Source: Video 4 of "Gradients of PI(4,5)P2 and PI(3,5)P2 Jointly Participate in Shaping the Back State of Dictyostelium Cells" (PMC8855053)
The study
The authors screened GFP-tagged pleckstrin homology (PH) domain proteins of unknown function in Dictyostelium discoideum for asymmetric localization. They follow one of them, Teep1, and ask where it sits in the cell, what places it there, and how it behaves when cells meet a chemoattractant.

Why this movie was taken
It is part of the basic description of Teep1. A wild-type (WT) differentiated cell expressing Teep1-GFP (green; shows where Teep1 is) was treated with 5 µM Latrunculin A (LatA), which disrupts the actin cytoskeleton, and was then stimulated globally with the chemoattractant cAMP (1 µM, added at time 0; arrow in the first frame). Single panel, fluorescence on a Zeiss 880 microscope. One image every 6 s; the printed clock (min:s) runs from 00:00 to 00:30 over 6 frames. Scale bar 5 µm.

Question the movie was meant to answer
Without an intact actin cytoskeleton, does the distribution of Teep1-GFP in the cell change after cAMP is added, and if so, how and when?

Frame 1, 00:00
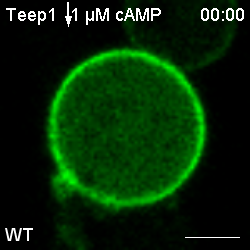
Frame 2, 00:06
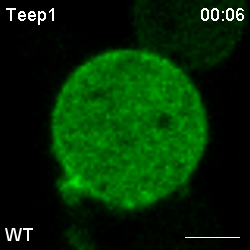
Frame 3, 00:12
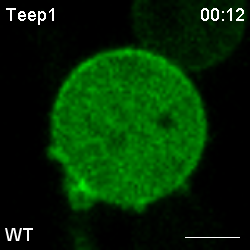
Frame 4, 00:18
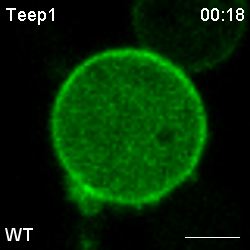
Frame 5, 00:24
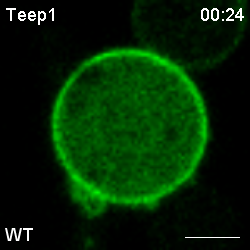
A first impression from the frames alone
Fast release, a brief hold, then slower and nearly complete return of Teep1 while cAMP presumably remains. Seen: the continuous rim is lost by 6 s, the interior is still bright at 12 s, a full rim is back at 18 s and it nearly matches the start at 30 s. Release fits in one interval, while return takes several and starts only after a hold. Established: cytosolic diffusion over such a cell takes seconds, and receptor signalling adapts. Inference: return is limited by restoration of the membrane site, or by reversal of a modification on Teep1, rather than by transport. The near-return to baseline would mean Teep1 binding follows the adapting part of the response, with no need for intact actin. The true peak may lie between frames.

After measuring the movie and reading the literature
Teep1 leaves the membrane briefly, then returns
When an actin-poisoned amoeba meets the attractant cAMP, the rear-marker protein Teep1 falls off the cell surface within 6 seconds and is almost all back by 30 seconds, a transient response that the source paper already plots and that the proteins PTEN and CynA are known to show.

Teep1 normally coats the rear of a Dictyostelium cell; in a cell rounded by latrunculin it coats the whole surface. The first reader saw it leave at once on cAMP, pause, and return more slowly. No file here can test why it returns: there is no site reporter, no cAMP measurement and no mock addition.

The pixels agree with what was seen. In the bright cell cytosolic signal rises from 62 to 105 in one interval, is 103 at 12 s, then falls to 67 by 30 s, while the rim does the reverse. About 90% of the change is undone. There is no saturation, repeated frame or large size change. Fast release and slower return appear in 3 of 3 cells measured, including a dim neighbour and Video 3 with actin intact. In latrunculin without cAMP the rim persists for 10 frames (Video 5), though it later dips after rapamycin.

The hold is weaker. It is clear in 1 of 3 cells. Two equal points 6 s apart may straddle a peak. The mean of 12 latrunculin cells falls steadily from 6 s, and Video 3 falls slightly by 12 s. The neighbour's 12 s value cannot be told from the bright cell's, but it has returned further by 18 s, beyond the scatter of same-size patches. Folic acid means look flat between 6 and 12 s within wide errors.

Cytosolic signal is flat from centre to 60 px while the rim refills, so transport is not the bottleneck. That part of the interpretation is supported. Site restoration, reversal of a modification and slow rebinding after a delay remain open; a delayed exponential fits well but has three parameters for five points. The paper leans towards the lipid site: the PH fragment gives the same transient, and the phosphatase Mtm6 visits the membrane at 6 s and is needed for full release. Against a simple version, mtm6- cells still respond and Inp54p depletion acts over minutes and only partly in WT cells. Adaptation under persistent cAMP is known for PTEN and Ras, but was not tested here.

The main result is not new. The text gives release in 5-10 s and return in about 30 s without actin, and Fig 1H,J show this cell and the time course. PTEN and CynA do the same in latrunculin, and PTEN loses its stable binding state even without PIP3. What is left is a difference in return timing between two cells.

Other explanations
1. Return because cAMP is degraded or diluted (about 10%): untested here; single bolus, no block of degradation stated in the passages read. Against: a review says PTEN returns and Ras and PI3K adapt under persistent uniform cAMP. 2. Modification of Teep1, then reversal (about 12%, may coexist): not excluded; N411 still responds, so a site would lie in that fragment; no phosphorylation data found. 3. Slow constant-rate rebinding after sudden site recovery: a delayed exponential fits the bright cell well (onset 13.7 s, rms 0.015), so this is not excluded; log decrements -0.03, -0.54, -0.67, -1.05 depend on the baseline. 4. Bulk PI(4,5)P2 loss: against, PHPLCdelta and Nodulin hardly enter the cytosol on folic acid in LatA (Fig 3F, n=8 and 10); not tested with cAMP. 5. Diffusion-limited return: against, flat cytosolic shells. 6. Focus or addition artefact (below 3%): against, stable radius, reciprocal rim and cytosol, neighbour and Video 3 respond, n=12 plot; but no mock addition was found.

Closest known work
Nearest: PMC8855053 itself (opened): same experiment, plotted. PMC10689845 (opened): CynA (n=15) and PTEN leave the membrane on global cAMP in LatA cells and return with adaptation, CynA slower than PHCrac; other proteins, 10 uM cAMP. PMC9630474 (opened): review; PTEN leaves and returns under uniform cAMP while G protein stays active; its membrane localisation needs no actin. PMC6203803 (opened): cAMP transiently suppresses the stable PTEN binding state even in pi3k1-5 null cells; PTEN membrane lifetimes of seconds. PMC3542079 and PMC7048775: openings only. Left as new: only a possible cell-to-cell difference in the timing of return, in 2 cells.

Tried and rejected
Saturation, repeats, size drift: none found. Cytosolic gradient as a sign of diffusion limit: none. First neighbour profile was poorly centred, replaced by fixed regions. Claim that the neighbour lacks the hold: withdrawn, since its 12 s value lies within patch noise of the bright cell. Hold as a general feature with cAMP: rejected for the means (Fig 1I,J) and for Video 3 as measured. Video 3 is less clean: the cell changes shape and its cytosol already reads 45.6 at addition against 32-37 before. Video 5 dips to a ratio of 2.0 about 75 s after rapamycin and partly recovers to 4.1, so the rim can fall without added cAMP; cause unknown.

